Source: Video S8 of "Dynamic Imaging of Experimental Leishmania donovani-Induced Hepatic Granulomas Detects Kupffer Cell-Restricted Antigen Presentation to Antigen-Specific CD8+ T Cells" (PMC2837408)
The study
The authors infect mice with L. donovani, a parasite that lives inside liver macrophages and induces focal clusters of inflammatory cells (granulomas). They use confocal and intravital 2-photon microscopy, flow cytometry and cell transfer to study which cells present parasite antigen to CD8+ T cells.

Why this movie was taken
It compares two infections side by side, 14-21 days after infection. Left ("Wild Type"): tdTomato-expressing wild-type parasites. Right ("PINK"): tdTomato-expressing parasites that also make ovalbumin (OVA). Red marks parasite-infected cells. Green marks transferred CFSE-labelled OT-I CD8+ T cells, whose receptor recognises an OVA peptide. Blue is not explained for this movie; in the paper's other 2-photon movies it is usually collagen (second harmonic signal). Each frame is an extended-focus view of a z-stack; stacks were typically taken every 15-30 s. Printed clocks run from 0 to about 49 min. Scale bars differ: 47 µm left, 31 µm right.

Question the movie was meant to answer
How do the transferred T cells behave around parasite-infected cells in each of the two infections?

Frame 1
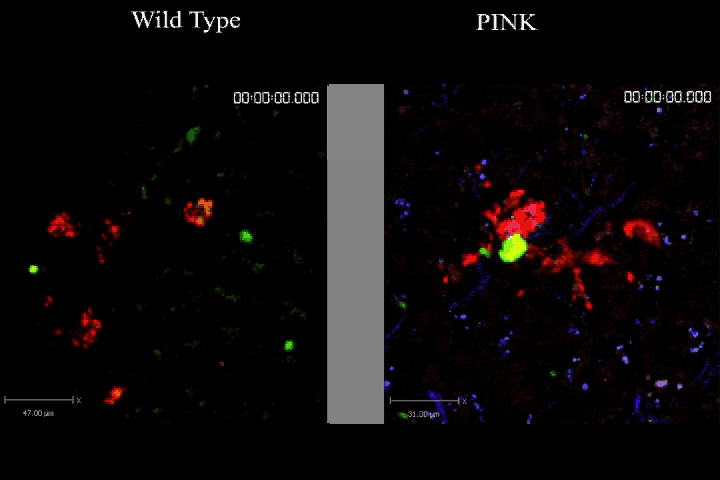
In the liver, Leishmania donovani survives as amastigotes inside resident macrophages, the Kupffer cells, which line the sinusoids and form the core of granulomas. A CD8+ T cell that crawls past can stop only if its receptor finds its peptide on MHC class I. OT-I cells see an OVA peptide, so the wild-type infection offers inflammation and parasites without that antigen, while the PINK infection adds it. The test is whether infected macrophages process parasite OVA and display it well enough to hold a T cell in place.

At the start, tdTomato in the wild-type liver lies in several separate, granular clusters, as expected for macrophages packed with parasites. The three clearest CFSE-labelled OT-I cells are rounded and lie tens of micrometres from the larger clusters. In the PINK liver, one OT-I cell, roughly 12 µm across, abuts a large, heavily infected cell or group of cells. Nearby, tdTomato extends along branching arms, probably those of a Kupffer cell spread along the sinusoids. The thin fibres are probably collagen.

This contact could be antigen-driven arrest, a chance passing, or overlap in the projected depth. Only how long it lasts, compared with wild type, can begin to separate these.

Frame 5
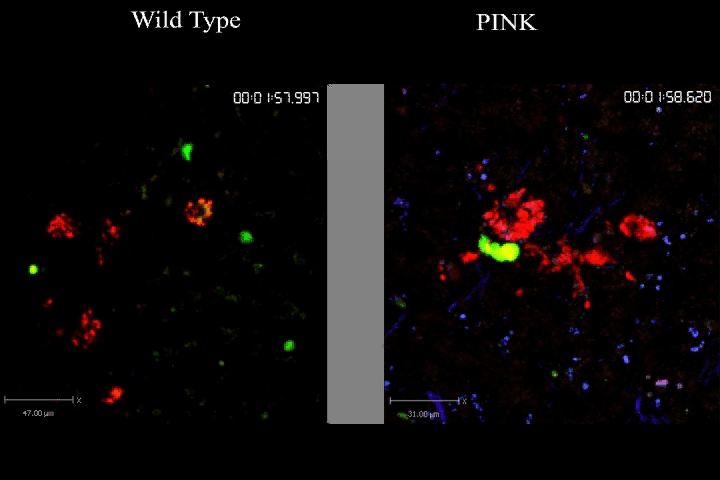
The OT-I cell in the PINK liver is not frozen in place. It keeps its contact but remodels it, spreading from a compact body into a curved, two-lobed shape about 18 µm long along the margin of the heavily infected cell. Its extension reaches and merges with a small CFSE-positive spot beside it, which may have been its own protrusion or part of a second T cell. Actin-driven probing of the macrophage surface, with adhesion holding the T cell close, would explain this, but so would the start of crawling past. Two minutes cannot tell them apart.

In the wild-type liver, one elongated OT-I cell migrates about 12 µm, roughly 6 µm/min, while the three rounded ones hardly move. Those three sit away from visible parasites, so immobility alone cannot be read as antigen recognition; they may be resting, lodged in sinusoids or dying. The infected macrophages stay put, as expected of sessile Kupffer cells.

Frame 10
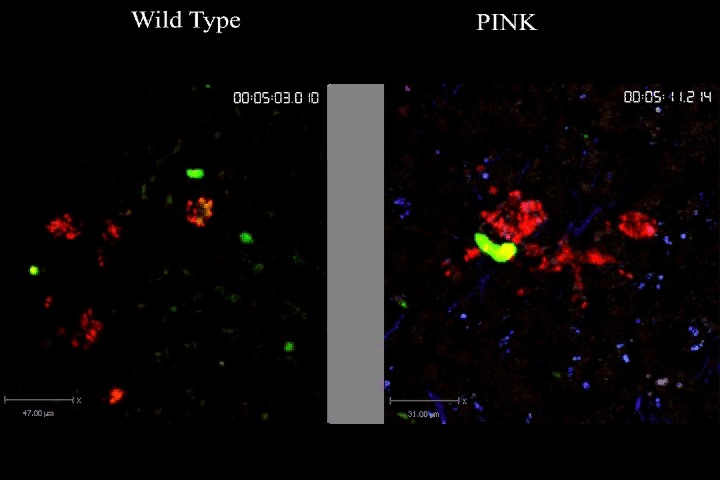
The OT-I cell in the PINK liver holds its place beside the heavily infected cell for a fifth minute, making a quick passing encounter less likely. Its two lobes smooth into one crescent about 20 µm long, whose thinner end reaches a little further around the infected cell while the broader end barely moves. That fits integrin adhesion, possibly reinforced by receptor signalling, with actin still reshaping the cell. Peptide recognition itself is not visible, and a tight sinusoid could also mould and hold the cell.

In the wild-type liver, the motile OT-I cell advances toward an infected macrophage, stretched along its path. It then slows, bends and turns sideways with about 13 µm still between them, having covered about 15 µm in three minutes. This resembles a T cell repolarizing its actin-rich front, perhaps at a bend in the sinusoid. It has not touched the macrophage, so it does not yet test whether contact without OVA is brief. The three rounded cells remain still.

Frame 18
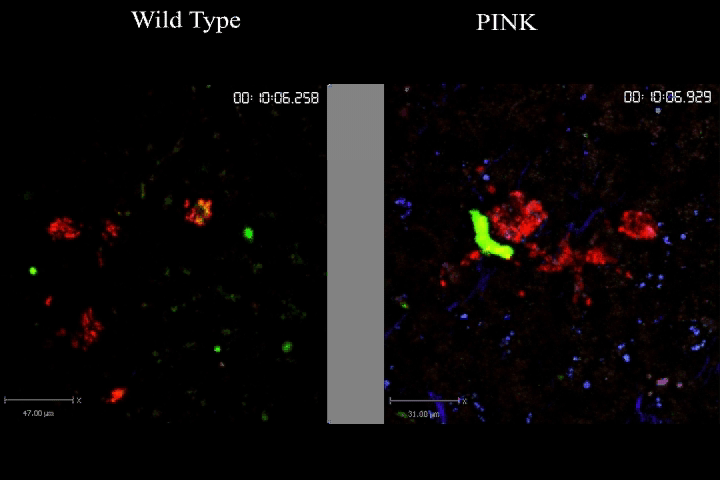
The OT-I cell in the PINK liver is now extending along the infected cell, not simply sitting beside it. Its end near the large infected mass stays put while the other advances about 11 µm around the margin in two steps, one between minutes 5 and 7 and a faster one, about 6 µm, between minutes 8 and 9. The cell lengthens from about 20 to 28 µm and its thick end slims, so cell body is probably being drawn into the extension. A polarized actin front pulling against an adherent rear would do this. Ten minutes of proximity fits antigen-driven retention, but a rear that later lets go would make this slow crawling along the macrophage or sinusoid.

In the wild-type liver, the motile OT-I cell stops and reshapes for about three minutes, then draws back from the infected macrophage, the gap widening from about 13 to 17 µm. After minute 8 it fades in place, leaving a dim remnant for about a minute, so it probably slipped out of the imaged depth; being swept off by blood would not leave a remnant. A small CFSE-positive body, about 5 µm across, appears over 80 µm away near minute 9, shifts about 7 µm, then stops. It is too far for crawling, so it is probably a different cell or a fragment. The wild-type comparison still lacks a contact to time.

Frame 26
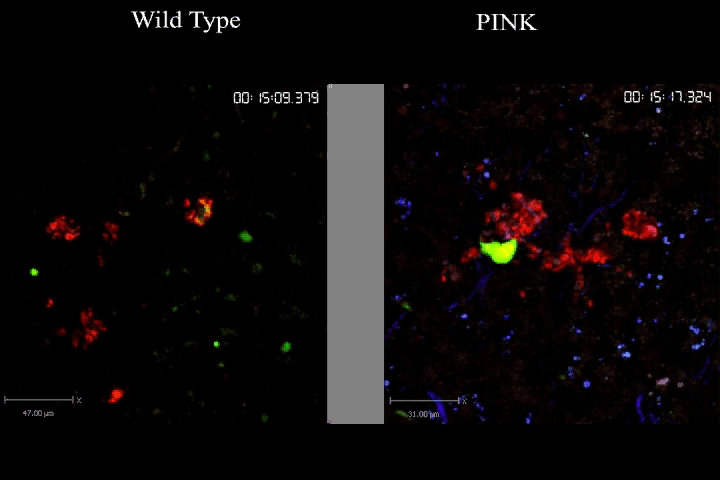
The OT-I cell in the PINK liver gathers itself up without leaving the infected cell. Near minute 11 its advancing end forks, one prong reaching toward the infected mass, and it stays at full stretch until about minute 12. Between minutes 13 and 15 that arm withdraws about 12 µm while the opposite end stays within a few micrometres. By minute 15 the cell is a compact half-moon about 17 µm wide, with its flatter side against the heavily infected mass. A myosin-driven contraction would explain such shortening after minutes of stretch, pulling in either a trailing rear or a probing arm. The cell body shifts only about 8 µm along the margin, so this looks like probing or repositioning within a contact lasting 15 minutes. The flattened face resembles a T cell synapse, but could simply be moulding against a neighbour.

In the wild-type liver, a CFSE-positive cell about 8 µm across appears between minutes 12 and 15, within 10 µm of where the motile OT-I cell faded, then dims again. It is probably the same cell coming back briefly into the imaged depth. It stays about 26 µm from the infected macrophage, further off than before, so it has withdrawn without contact. The rounded OT-I cells barely move.

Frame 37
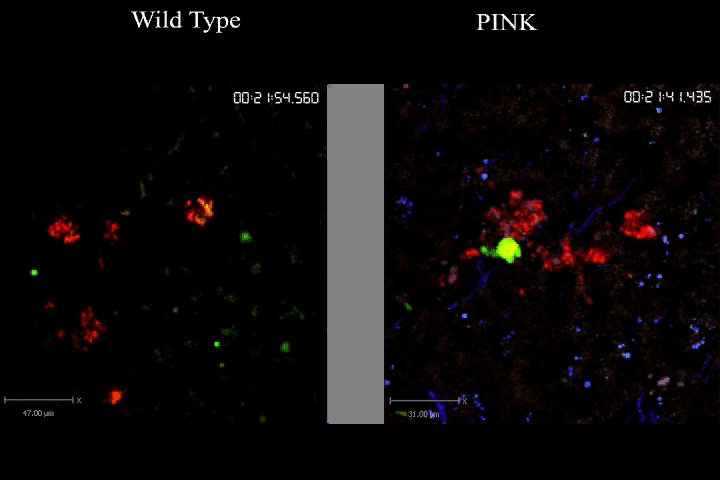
The OT-I cell in the PINK liver is probing from a nearly fixed spot beside the infected macrophage, not crawling along it. By minute 17 it sends a thin arm about 10 µm around the infected mass, then withdraws most of it within a minute. A blunt protrusion next rises toward the macrophage from the other end, is drawn in by about minute 20, and the cell rounds to about 11 µm. Its body shifts only about 5 µm overall, so actin-driven arms are probably being tried and abandoned while adhesion holds the cell. This weakens the slow-crawling reading and makes 21 minutes of proximity look more like retention, perhaps by OVA peptide, although a confining sinusoid remains possible. As the cell compacts, it uncovers the small CFSE-positive spot seen beside it at the start, in the same place to within a micrometre. That spot is therefore a separate, fixed body, a T-cell fragment or part of a deeper cell, that the T cell had spread over. From about minute 21 a dim CFSE-positive process bridges the gap to it.

In the wild-type liver, the rounded OT-I cells stay still away from the main infected clusters, and no new contact forms to compare.

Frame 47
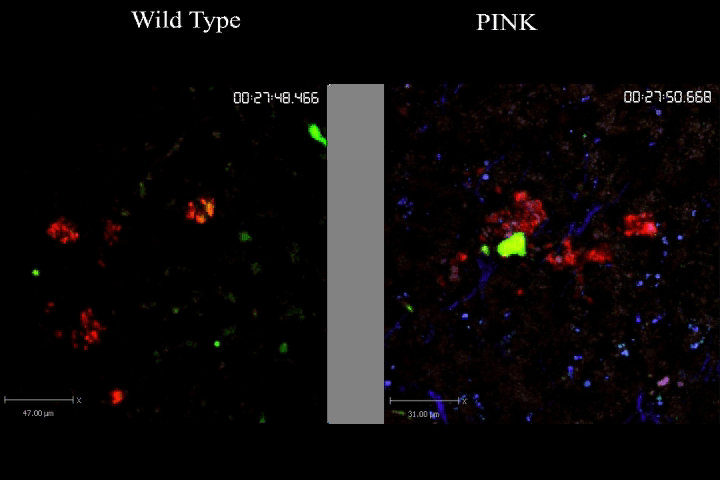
The OT-I cell in the PINK liver keeps its position beside the infected macrophage for a 28th minute and now turns its activity toward it. The rounded body becomes angular by about minute 25, pushing a lobe up along the infected mass, then broadens into a wedge about 14 µm across. Its centre shifts only about 3 µm, toward the macrophage. Actin-driven spreading from an anchored body, perhaps sustained by receptor signalling, would explain this better than crawling away, though recognition remains inferred. The dim bridging process disappears between minutes 23 and 24, leaving the fixed CFSE-positive spot alone about 5 µm away. It was probably a short-lived thin protrusion or tail lying over that spot, or a thin neighbour between them.

In the wild-type liver, a bright OT-I cell enters after minute 25, crawling a few micrometres per minute with a broad front and narrow tail, the usual amoeboid shape. It is still about 80 µm from the nearest large infected cluster, so it shows motility in this liver but not yet a contact. The rounded cells stay still.

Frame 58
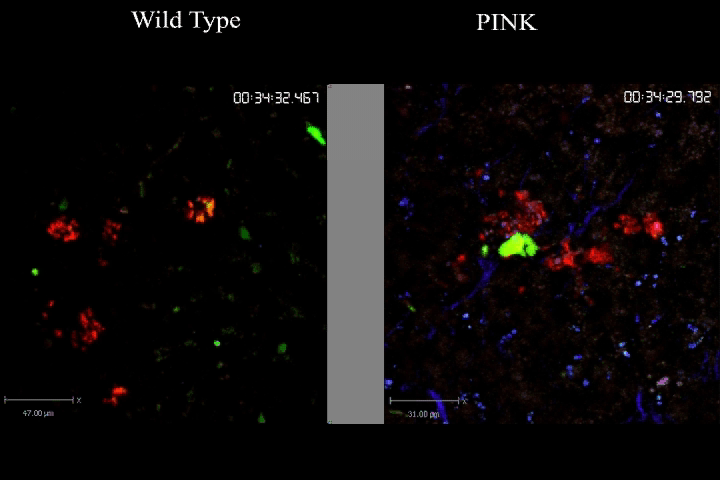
The OT-I cell in the PINK liver redirects its probing while its body holds against the infected mass. By minute 29 it pushes a narrow arm away from the first macrophage's flank toward the neighbouring branched infected cell. Between minutes 32 and 33 the arm broadens into a second lobe with a cleft behind it, lengthening the cell from about 14 to 18 µm but stopping about 3 µm short. Actin-driven scanning from an anchored body fits nearly 35 minutes of proximity, though a confining sinusoid remains possible.

Infected cells are not wholly sessile: tdTomato in another PINK cell spreads from about 16 to 20 µm and splits into two clumps, probably a macrophage stretching or two separating.

In the wild-type liver, a dim OT-I cell probably makes the first close approach to an infected macrophage. A CFSE-positive body up to 10 µm long appears beside an infected cluster after minute 31, points a short process at it with a gap of only 2-4 µm for about a minute, then retreats to about 7 µm by minute 34. Its changing shape and lack of tdTomato-channel signal favour a T cell over autofluorescence, but its dimness suggests it sits at the edge of the imaged depth, so touch is uncertain. The bright OT-I cell crawls inward, rounds near minute 32, then doubles back.

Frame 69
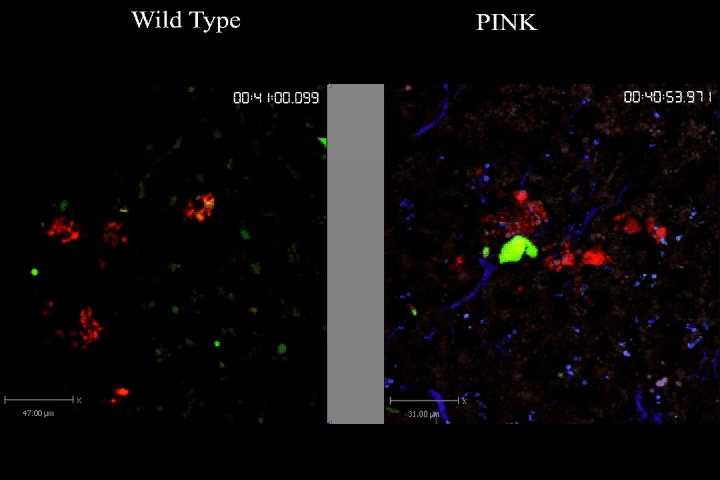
The OT-I cell in the PINK liver stays anchored to the infected macrophage and keeps testing its surroundings. The arm it sent toward the branched infected cell is drawn in by minute 37, compacting the cell from about 18 to 15 µm. It then stretches back to about 18 µm by minute 40, lowering one blunt end away from the macrophage and re-forming a curved lobe on the opposite side, which again stops 4-5 µm short of the branched cell. Alternating actin-driven extension and myosin-driven retraction around a stable adhesion would explain this. Nearly 41 minutes of proximity favours retention, though neither peptide recognition nor confinement can be seen. The small CFSE-positive spot persists unmoved, as expected of a fixed body separate from this cell.

In the wild-type liver, the bright OT-I cell stretches outward, rounds up and lingers, then largely leaves the field, still about 80 µm from any large infected cluster. The dim CFSE-positive body that came within a few micrometres of an infected cluster does not re-engage it. Its gap widens to about 10 µm near minute 37, then varies between 7 and 12 µm as it fades in and out, so it is probably a T cell hovering at the edge of the imaged depth. Its close approach was thus brief, though its dimness limits that reading.

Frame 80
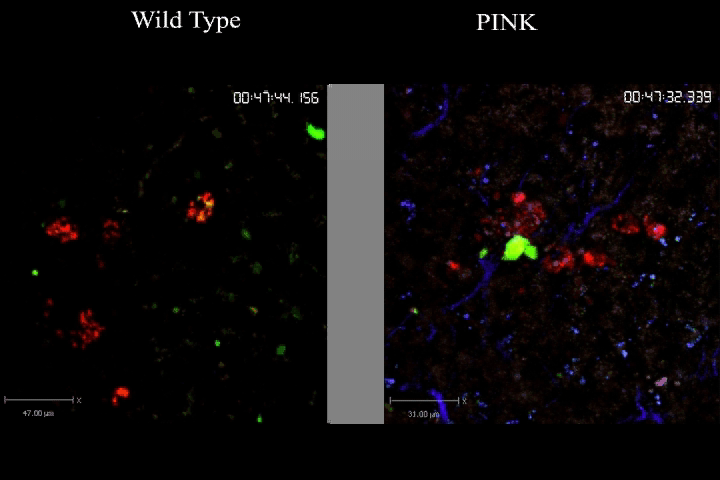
The OT-I cell in the PINK liver stays on the infected macrophage's margin into a 48th minute, and its shape changes are now small. Its lobe toward the branched infected cell persists with the cleft behind it, while the opposite end draws in gradually from about minute 45, shortening the cell from about 18 to 16 µm. Continued low-level actin and myosin activity around a stable adhesion would explain this. The small CFSE-positive spot stays separate.

In the wild-type liver, the bright OT-I cell re-enters by minute 43 and then lingers for about five minutes, extending and withdrawing a tail while its body shifts only a few micrometres, nearly 80 µm from any large infected cluster. Pausing while changing shape therefore occurs without OVA or visible infected contact. A dimmer CFSE-positive body also appears from about minute 42, some 10 µm from the infected macrophage that the first motile cell approached, and stays near there, flickering in brightness. It is probably an OT-I cell just outside the imaged depth, so lingering close to an infected cell may also occur without OVA, though no contact is visible. The PINK cell's far longer apparent contact remains the better hint of antigen recognition, from one cell with no matched wild-type contact.

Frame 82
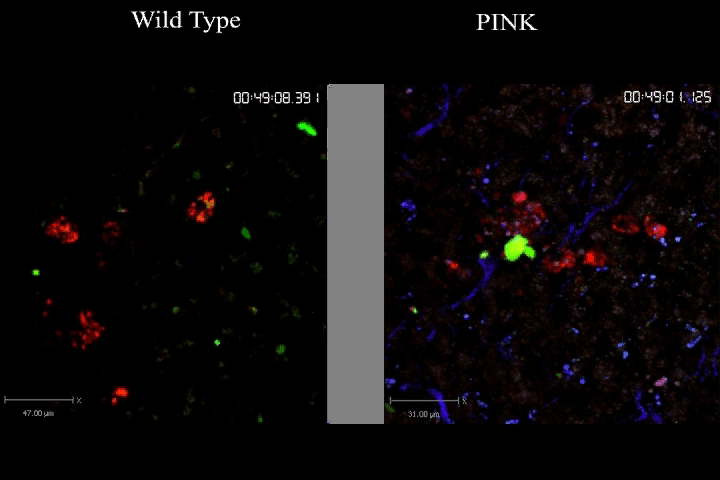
The wild-type OT-I cell ends its pause with a fresh step inward, while the PINK OT-I cell remains at its infected macrophage. Without visible contact, the wild-type cell shortens from about 14 to 11 µm almost in place. Within the next half minute it stretches to about 16 µm, thins and shifts some 4-5 µm inward, probably as myosin-driven contraction gives way to a new actin-rich front. It is still about 75 µm from the nearest large infected cluster, and one step cannot show that sustained crawling has resumed.

The PINK cell shortens from about 16 to 14 µm by drawing its side lobe in slightly, staying against the infected mass into a 50th minute. Retention through antigen recognition and adhesion would explain that persistence while shape keeps changing, and OVA peptide on the macrophage's MHC class I is the likely cue. Confinement in a sinusoid or overlap in depth remains possible. With one engaged cell, and only a dim, brief close approach in the wild-type liver for comparison, this movie suggests antigen-dependent arrest but does not prove it.

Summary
Leishmania persists inside liver macrophages. A CD8+ T cell should arrest on one if its receptor finds its peptide on MHC class I; adhesion and actomyosin then let it hold on while its shape changes. That machinery is known from other work; here only positions and shapes are visible.

In the PINK liver, one OT-I cell lies within about a micrometre of a heavily infected cell or group from 0 to 49 min. It stretches to about 28 µm by 10 min, contracts by 15 min and rounds to about 11 µm by 21 min. Later it extends lobes, including toward a branched infected cell, but its body stays at the infected margin.

In the wild-type liver, one OT-I cell crawls at about 6 µm/min, stops about 13 µm from an infected macrophage, draws back and fades after 8 min; probably the same cell reappears briefly, further off, at 12-15 min. Another enters after 25 min, pauses, leaves and returns, always 70 µm or more from large infected clusters. A dim CFSE-positive body comes within 2-4 µm of an infected cluster for about a minute near 32 min, then retreats. Another hovers about 10 µm from an infected macrophage after 42 min. Several rounded cells barely move throughout.

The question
Partly answered. In the PINK infection, the one engaged OT-I cell keeps apparent contact for the whole recording while changing shape; the frames at 0, 10, 21, 41 and 49 min show this. In the wild-type infection, OT-I cells crawl, pause or hover without sustained contact, the closest approach being brief (31-33 min). This fits OVA-dependent retention. However, the study's companion movie of OT-I cells and labelled macrophages (Video S7) shows wild-type cells reshaping beside macrophages for tens of minutes, so lingering there does not itself require OVA. One PINK cell, projected depth and possible confinement in a sinusoid also prevent a firm conclusion about antigen.

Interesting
1. The retained PINK T cell never settles into a fixed shape. It may be scanning neighbouring macrophages from a stable adhesion. I am confident of the remodelling, but not of its purpose. Calcium and actin reporters, with MHC class I or LFA-1 blockade, would test whether signalling or adhesion holds it.

2. The PINK infected cells lose tdTomato signal, by about 70% in the large mass, while collagen and background signals rise. The branched cell's descending arm fades mostly in place, so bleaching or depth drift is likelier than retraction or parasite loss. The neighbour that separates into two clumps, about 11 µm apart by 34 min, is better evidence of real movement. A macrophage membrane label, imaged in deeper stacks with and without OT-I cells, would help.

3. One wild-type infected cluster carries overlapping tdTomato and CFSE-channel signal from 0 to 49 min. Equally bright clusters nearby carry far less, so simple spectral bleed-through is unlikely; engulfed T-cell material, an overlying T cell or autofluorescence remain. Spectral imaging of infected mice without transferred cells, and single z-planes, would discriminate.

